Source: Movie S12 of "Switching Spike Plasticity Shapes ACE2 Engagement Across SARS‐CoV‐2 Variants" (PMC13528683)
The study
The authors film single, purified spike trimers from the ancestral virus and nine variants with high-speed atomic force microscopy (AFM), and separately measure how each binds the receptor ACE2.

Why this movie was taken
It is one of twelve raw recordings of spikes moving on mica in buffer at room temperature. The caption names no variant; as the last of the series it is probably Omicron JN.1, but the file numbering is inconsistent, so this is unsure. The protein is a recombinant ectodomain stabilised in the prefusion form. No cells and no fluorescence: brightness shows height. Spikes chosen for analysis lie stalk up, with the three receptor-binding domains (RBDs) touching the mica. Coloured dots are on the first frame but not the last; they probably mark the manually tracked spike centre (blue) and three RBD tips (cyan, green, red). Methods give about 160 ms per frame and an 80 × 80 nm field (0.8 nm per pixel), so 249 frames would last about 40 s. The scale bar length is not stated.

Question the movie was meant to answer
How far from the centre do the three RBDs reach, and how do they move over time?

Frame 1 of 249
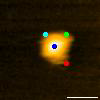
The system is a single SARS-CoV-2 spike ectodomain, a trimer in which each subunit pairs a receptor-binding S1 with a fusion-driving S2. On a virion, S2 anchors the spike by its stalk and the RBDs crown the far end. From other work, each RBD hinges between "down", which hides much of its ACE2-binding surface, and "up", which exposes it. ACE2 binding favours opening and S1 release, freeing S2 to refold and fuse membranes. Here stabilising changes hold S2 prefusion and no ACE2 is mentioned in the bath, so the experiment probes the RBDs' own thermal motion, limited by their contact with mica.

The trimer now sits as one compact particle, highest at its centre and sloping to a low, uneven rim, which fits a stalk-up spike with its S1 domains spread beneath. The RBDs do not resolve as separate lobes, partly because the AFM tip broadens the outline. If the field is 80 nm, the presumed tip marks lie roughly 12, 14 and 17 nm from the centre, so the trimer looks asymmetric, with the farthest mark at the end of a thin, low extension. That RBD may be reaching outward, but one frame cannot separate hinge opening from flattening on mica or uncertain marking.

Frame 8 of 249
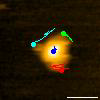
The trimer's RBDs are moving independently, and one now swings out as a distinct low arm. Tracks trailing the marks support reading them as centre and RBD tips. The cyan-marked tip first wanders near the core, then sweeps around one flank over two or three frames (under half a second at 160 ms per frame). Its reach goes from about 12 nm at the start to roughly 20 nm, then back to about 16–17 nm, for an 80 nm field. A real, narrow projection under the mark in the last two frames supports this extension.

The green-marked tip first swings clockwise by about 25°, then back past its start, and its reach grows from about 13 to 16 nm because the core moves away from it. The red-marked tip jumps to and fro, partly along the fast-scan direction, so its motion is less certain. The core stays tall and intact as its centre shifts about 4–5 nm, by diffusion or drift.

Thermal motion at the RBD hinge, transiently caught by mica, probably drives this. The reach fits earlier high-speed AFM of spikes on mica, where RBDs extended 10–20 nm from the central axis and opened wider than in cryo-EM structures (PMC9789309), so some extra splaying of S1 is possible but not required.

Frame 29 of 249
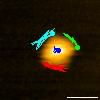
The whole trimer appears to turn slowly on the mica, while each RBD tip jitters faster on top of that turn. Averaged over about a second at each end of these 3.4 s, the cyan- and green-marked tips shift roughly 20° clockwise around the core and the red-marked tip about 40°.

Single frames exaggerate the turn, because the cyan- and red-marked tips typically jump 15–20° from one frame to the next, and the green-marked tip about 9°. Other high-speed AFM recordings found RBDs turning 19–24° per 154 ms frame (PMC9789309), so this jitter is ordinary and probably reflects local S1 flexing. Weak contacts breaking and re-forming on mica could turn the whole trimer in small steps, though pushes from the scanning tip could too.

The low cyan arm has withdrawn, and all three reaches are now near 14–16 nm for an 80 nm field. The trimer briefly stretches toward the green- and red-marked tips, then rounds up somewhat. Its tall core persists, so S1 rearranges reversibly without visible trimer breakup.

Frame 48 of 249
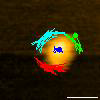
The trimer keeps its clockwise-turned pose rather than swinging back, while its S1 arms splay into a triangle. Averaged over the last 1.5 s, the cyan-marked tip sits about 20° further clockwise than a second before this interval ended its predecessor, whereas the green- and red-marked tips gain less than 10°, so the shared turn is slowing. The core stays tall and has moved about 3 nm toward the green side.

From about frame 34 the outline becomes clearly triangular, as expected if all three S1 arms splay. One corner points at the green-marked tip, which reaches about 14–19 nm, and a low projection appears on the flank between the cyan and red tracks. The red-marked tip repeatedly reaches 18–21 nm on that side, although the mark does not always sit on the projection. Transient mica contacts probably hold and release each arm.

In the last frame the body rounds up and the green-marked tip jumps nearly 30° counterclockwise. A baseline step crosses that scan, so this single-frame change may be a tip push rather than a lasting move.

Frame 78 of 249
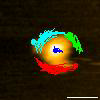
The whole trimer turns back counterclockwise, and by the end the red-marked arm stretches out low while the tall core holds. Averaged over the last 2.4 s, the cyan- and green-marked tips sit about 30–35° counterclockwise of where they were at the end of the previous interval, and the red-marked tip about 50°. This roughly undoes the earlier clockwise turn. Such a shared swing fits the trimer rocking on its mica contacts, although manual marking that keeps each tip in its own sector could make the motions look more coordinated than they are.

The red-marked tip adds its own extension. It moves from the cyan-side flank to the green side, where the body first bulges and then sends out a thin, low projection, with a reach near 20–22 nm for an 80 nm field. Nearby scan streaks suggest a loosely held segment being dragged, so this length is uncertain. The cyan-marked tip ends near 19 nm over a faint low shoulder.

The core shifts about 3–4 nm early, then stays within 1–2 nm, so the later extensions lie mainly in the splayed base.

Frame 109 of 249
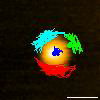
The trimer's red-marked arm swings around and reaches farther before it draws in, and later the whole body shifts. Within about 0.6 s the red-marked tip leaves its outstretched green-side position and moves round the red side of the trimer, reaching about 20–23 nm in frames 79–82 for an 80 nm field, over a faint low lobe. By frame 83 it is back near 17 nm. A second excursion, toward the cyan side, reaches 20–22 nm at frames 88–90. The arm therefore sweeps and recoils repeatedly, as a flexible S1 segment catching and losing mica would.

The green–red flank stays frayed for about 3 s, so another loosely held part of S1 is probably moving there faster than the scan. The green-marked tip holds nearly still at 12–15 nm until frame 95, then flips clockwise by about 50° for a frame or two at a time, which may be competing features claiming one mark.

Around frames 95–104 the core shifts about 4 nm toward the red side, then part-way back, so some of the later tip motion is the whole trimer moving. The core stays tall, consistent with a stable S2 and reversible S1 contacts, although dragging by the scanning tip remains possible.

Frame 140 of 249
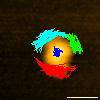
The S1 base re-splays, now mainly toward the flank between the cyan- and green-marked tips, while the trimer's tall core stays intact. Over these 5 s the core ends about 2–3 nm toward the green side, so part of the change is the whole trimer drifting or tilting.

A low shoulder between these tips broadens by frame 114, shrinks by 119, then returns as a narrow apex by 125 and largely persists. The cyan-marked tip moves toward it, averaging about 40° further clockwise late in the interval, while the green- and red-marked tips turn about 10° the other way. That unequal motion supports local S1 flexing here rather than rotation of the trimer, although the close cyan and green positions leave the shoulder's ownership ambiguous.

The green-marked tip goes from about 13 to 17 nm for an 80 nm field. The red-marked tip makes brief excursions to 18–20 nm, near frames 121, 128 and 137. Overlying tracks hide most of the red arm, so its extension is less certain. Re-splaying after retraction fits thermal S1 flexing with reversible mica contacts, although tip dragging could contribute.

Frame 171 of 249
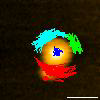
The red-marked S1 arm keeps reaching out and recoiling, and in the last frame a separate-looking low lobe flashes up on its cyan side. Throughout these 5 s the red-marked tip makes one- or two-frame excursions to about 20–22 nm for an 80 nm field, first on the red side, then repeatedly toward the green side (frames 151 and 164). These match its earlier longest reaches, so the arm is sampling a familiar range.

Near the end its track pushes outward again at 20–21 nm. In frame 171 the mark jumps about 40° to the new lobe, 21–23 nm from the core. Nothing shows there in the frame before, so an S1 arm would have had to swing there within 160 ms. The track hides any link to the core, and a detached S1 piece, an adsorbed contaminant or tip dragging remain possible.

The low shoulder between cyan and green flickers, then has largely withdrawn by the end, while both of those tracks gain little new ground. The tall core ends only 2–3 nm toward the red side, so whole-trimer drift cannot explain the extension.

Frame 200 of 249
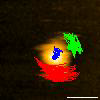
The trimer re-splays its S1 base toward the cyan–green side while its tall core sits 2 nm closer to the red-marked side. The outlying lobe at the red-marked tip is gone one frame later, leaving only a faint glow, and a faint streak briefly appears beyond the green–red flank, about 20 nm from the core for an 80 nm field. A loose arm could have recoiled that fast, but a mobile fragment or contaminant fits as well.

A low shoulder between cyan and green returns by frame 181 and largely persists, broadest at 190. The marks around it reach farther than before, green to about 20 nm and cyan to 20–22 nm. The red-marked tip meanwhile swings to the green side at 21–23 nm near frame 188 and again at 199. All three arms therefore reach 20 nm or more at times, and S1 is splaying on several sides in turn.

The core shifts early and then holds until the last frame, when it moves about 2 nm toward the cyan flank and a low, streaked projection emerges there, about 17–19 nm out. Probably S1 is caught on mica while S2 shifts or tilts above it, though tip dragging could stretch the projection. The cyan track vanishes in the same frame, so only the marking, perhaps the tip assignment, is lost.

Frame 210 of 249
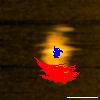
The trimer's S1 base keeps flexing for about 1.3 s, then the whole particle abruptly loses its compact form. Until frame 208 the core stays tall while a low shoulder on the cyan flank broadens, frays and largely draws in. The red-marked tip also makes brief outward excursions, to about 20–22 nm for an 80 nm field, over faint low signal.

Within the next 0.3 s the particle stretches toward the cyan–green gap, its core becomes lower, and its edges turn ragged from one scan line to the next. A low piece appears about 20 nm out, separated from the body by a dark gap. Probably the trimer loses part of its hold on mica and slides or tips over while being scanned. In other high-speed AFM, spikes sit either stalk up or sideways with the stalk also touching mica (PMC9789309), so the piece could be a fallen stalk as well as a trailing S1 arm or a fragment nearby. A tip push is a strong alternative cause, because baseline bands cross this frame. One frame cannot show S1 shedding or S2 refolding, and the lost green track is only lost marking.

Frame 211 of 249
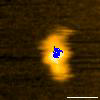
The trimer regains a tall core within one 160 ms frame but does not become compact again. Its highest part now sits 2–4 nm toward the red side of the marked centre, for an 80 nm field. This recovery argues against collapse or S2 refolding, and suggests that the lowered core in the last frame was mostly a brief tilt, slide or tip push.

The red-marked track disappears, exposing a low, broad lobe continuous with the body and reaching about 20 nm from the core. This is probably a splayed S1 arm and makes the red-side extensions more believable, but the track hid this area, so when the arm extended is unknown. Its outline steps inward abruptly between scan lines, so the protein or scanning tip may have jumped there, distorting its shape.

The outlying piece beyond the cyan–green gap persists near 20 nm, now joined to the body by faint low signal. That favours an attached part of the spike, either an S1 arm or the fallen stalk, over a free fragment, without proving attachment.

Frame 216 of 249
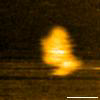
The trimer settles into a stretched form for about half a second, then its tall core becomes unstable. The piece beyond the cyan–green gap fills in within one frame as a broad lobe continuous with the body, and it stays about 20–22 nm from the core for an 80 nm field. That strengthens the case for an attached part over a loose fragment. It may be an S1 arm, or the stalk if the spike has tipped onto its side. The red-side lobe opposite also persists, while a small projection on the cyan flank comes and goes. Two regions are probably held on mica while other parts keep flexing.

In the last 0.3 s the highest part breaks into patches offset between scan lines, and one then appears about 12 nm from the old centre, toward the green–red flank. The core probably jumps or tilts during the scan, so one core could be recorded twice. Baseline steps cross this region, making a tip push equally plausible. Subunit separation is possible but unproven, since the centre track hid part of the core until frame 214.

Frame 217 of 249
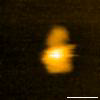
The trimer pulls back together within one 160 ms frame. The two offset high patches give way to a single tall core, about 2–3 nm from the previous main peak for an 80 nm field. The earlier baseline bands are gone too, so the doubled core was more likely one core caught twice during a jump or tip push than separating subunits.

The compact shape does not return. The lobe beyond the cyan–green gap stays at a similar position but now looks lower than the body and is set off by a notch, as expected for a splayed S1 arm flattened on mica or for a stalk lying on it; a contrast change may exaggerate the drop. Opposite it, the base has merged into one broad body, ending about 14 nm from the core.

The body widens abruptly between scan lines, and thin streaks leave the flank near the former second patch. S1 there is probably loosely held, or the trimer shifted again mid-scan; tip dragging remains possible.

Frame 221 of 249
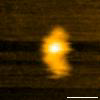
The trimer's tall core jumps across its splayed base instead of settling. The core moves about 5–6 nm toward the lobe beyond the cyan–green gap, for an 80 nm field. The high region splits into offset patches at frame 218, then is single again one frame later at the new site and stays within 1–2 nm, so the regrouping I described at frame 217 was only a pause.

That lobe's outer end barely moves, which fits an S1 arm, or a fallen stalk, held on mica while the rest of the trimer shifts or tilts toward it. The red-side base now reaches about 22–24 nm from the core, up from 14, but over half of that gain comes from the core's move. The rest comes late: a small lobe emerges at frame 220, then frays as the base narrows on the green–red flank. A loosely held S1 segment probably slides out there, although baseline bands in two of these scans keep tip dragging plausible.

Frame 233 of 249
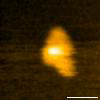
The trimer's core and one lobe hold still for about 1.6 s while its red-side S1 arm keeps slipping, and then that arm changes its grip and the tall core steps partway back. At frame 222 the arm thins into a spur pointing toward the green flank, about 26 nm from the core for an 80 nm field, with a faint separate patch beyond the base. It is broad again one frame later, then frays repeatedly and sends a shorter streak the same way at 228. A low projection on the green flank also comes and goes, reaching 14–18 nm. S1 in both places is probably only weakly held, although one-line extensions such as that at frame 229 may be tip dragging. Until frame 231 the core stays within 1–2 nm.

In the last 0.3 s the core moves about 3 nm toward the red side, undoing roughly half its earlier jump. The red-side arm's end swings 7–8 nm toward the green flank, the direction of the earlier streaks, and still reaches about 24 nm. It probably lost one mica contact and found another, or was pushed by the tip. The opposite lobe's end stays put, as expected for a firmly held S1 arm or a fallen stalk, while its inner part broadens into the green flank. The dark baseline bands have faded, supporting a real rearrangement.

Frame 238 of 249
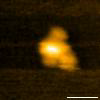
The trimer's red-side S1 arm keeps losing and regaining its hold on mica, so the new grip I proposed at frame 233 was short-lived. Over about 0.8 s its end is first drawn in to about 19 nm, for an 80 nm field. It then becomes a thin spur toward the green flank, cut off abruptly between scan lines, then streaks and an offset strip. It ends as a broader lobe again reaching about 23–24 nm. That segment probably moves faster than the scan; tip dragging could produce the thinnest forms.

The opposite lobe's outer end barely moves, consistent with a firmly held S1 arm or a stalk lying on mica, while the tall core only jitters by 1–3 nm. By the end a cleft separates the red-side arm from a shorter lobe near the cyan flank, perhaps revealing a third S1 region. Three low regions around one core would be expected of a splayed trimer, but also of two S1 arms plus a stalk. A notch also sets off the held lobe on its green side, as briefly at frame 235, but dark baseline bands in both scans may exaggerate it.

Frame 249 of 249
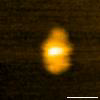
The trimer pulls its red-side S1 arm back in and ends this 1.8 s as an elongated particle with a single tall core. The arm still reaches about 23–24 nm at frame 240, for an 80 nm field. By 242 its broad lobe is gone and the cleft has closed, so the third S1 region I suggested stays unresolved. Thin streaks persist at the base until about 248, probably a loose S1 segment moving faster than the scan or dragged by the tip. They then give way to a rounded end about 17–18 nm from the core, partly because the core steps 3–4 nm toward it.

On the green flank, a spur smears out with the core at frame 243 and leaves a short stub, again weakly held S1 or tip dragging. The opposite lobe's outer end moves only 1–2 nm, supporting a firm mica contact. The trimer thus draws one arm in without regaining its initial compactness, with at least one contact outlasting the movie. That fits reversible S1 flexing around an intact core, and equally a spike that has tipped onto its side with its stalk held on mica.

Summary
The spike's S1 domains, including the RBDs, appear to flex by thermal motion around a tall core, probably S2, while reversible contacts with mica catch and release them. Two motions overlap. From frame to frame the tips jitter by up to tens of degrees with little coordination. More slowly, all three turn together, roughly 20–50° clockwise by about 7 s and back counterclockwise by about 12 s (frames 10–78), as if the whole trimer rocks. The base also splays and draws in repeatedly, most clearly on the red-marked side from 12 s and the cyan–green side after 18 s. The core stays tall and drifts several nanometres.

At about 33.4 s (frame 210) the trimer abruptly stretches and its core looks lower. A tall core returns one frame later, arguing against S2 refolding. Two low lobes then lie on opposite sides. One outer end stays nearly fixed, while the core shifts 5–6 nm and the red-side arm repeatedly loosens. By 39.7 s that arm has partly retracted, but the particle remains elongated. The spike may have splayed two S1 arms, or tipped onto its side with its stalk on mica. Tip pushing could contribute throughout, especially during the sudden late changes.

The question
This movie answers partly. The scale bar matches one labelled 25 nm in a companion movie, supporting an 80 nm field. The three marked tips start about 12–17 nm from the centre and mostly range over 13–20 nm, averaging about 15–17 nm, within the 10–20 nm reported for RBDs in other high-speed AFM (PMC9789309). The red-marked tip makes many brief excursions to 20–23 nm, from frame 75 onward, and the cyan-marked tip reaches 20–22 nm near frame 180. A lobe at frame 171 lasts one frame and is less secure. Unmarked lobes reach 20–24 nm in frames 211–240, with a thin spur to about 26 nm at 222. The tips sweep broad, mostly separate sectors, extending and retracting over fractions of a second to seconds.

Three RBDs are never cleanly resolved together. Tip broadening, covering tracks, uncertain assignment and track loss (frames 200–214) limit distances. One unconfirmed variant allows no comparison.

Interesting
First, the stretched form, entered within about 0.3 s at frame 210, lasts to the end. Other recordings show spikes either stalk up or sideways with the stalk touching mica (PMC9789309), so this may be a change of orientation; opening of S1 or damage are alternatives. I am fairly sure of the shape change and unsure of its cause. Absolute height profiles, and recordings at several imaging forces, would help separate these.

Second, one lobe's outer end stays nearly still over frames 216–249, about 5 s, while the core and opposite arm move. I am moderately sure of the anchoring, and unsure whether the lobe is S1 or stalk. Labelling with RBD-specific Fabs or a stalk tag would test this.

Third, the early slow turns are shared by all three tips, yet the fast jitter is not, so whole-trimer rocking and separate S1 flexing may both be present. Confidence is moderate, because manual marking that keeps tips in separate sectors could impose some coordination. Disulfide-locked-down RBDs should keep the rocking and lose the jitter.

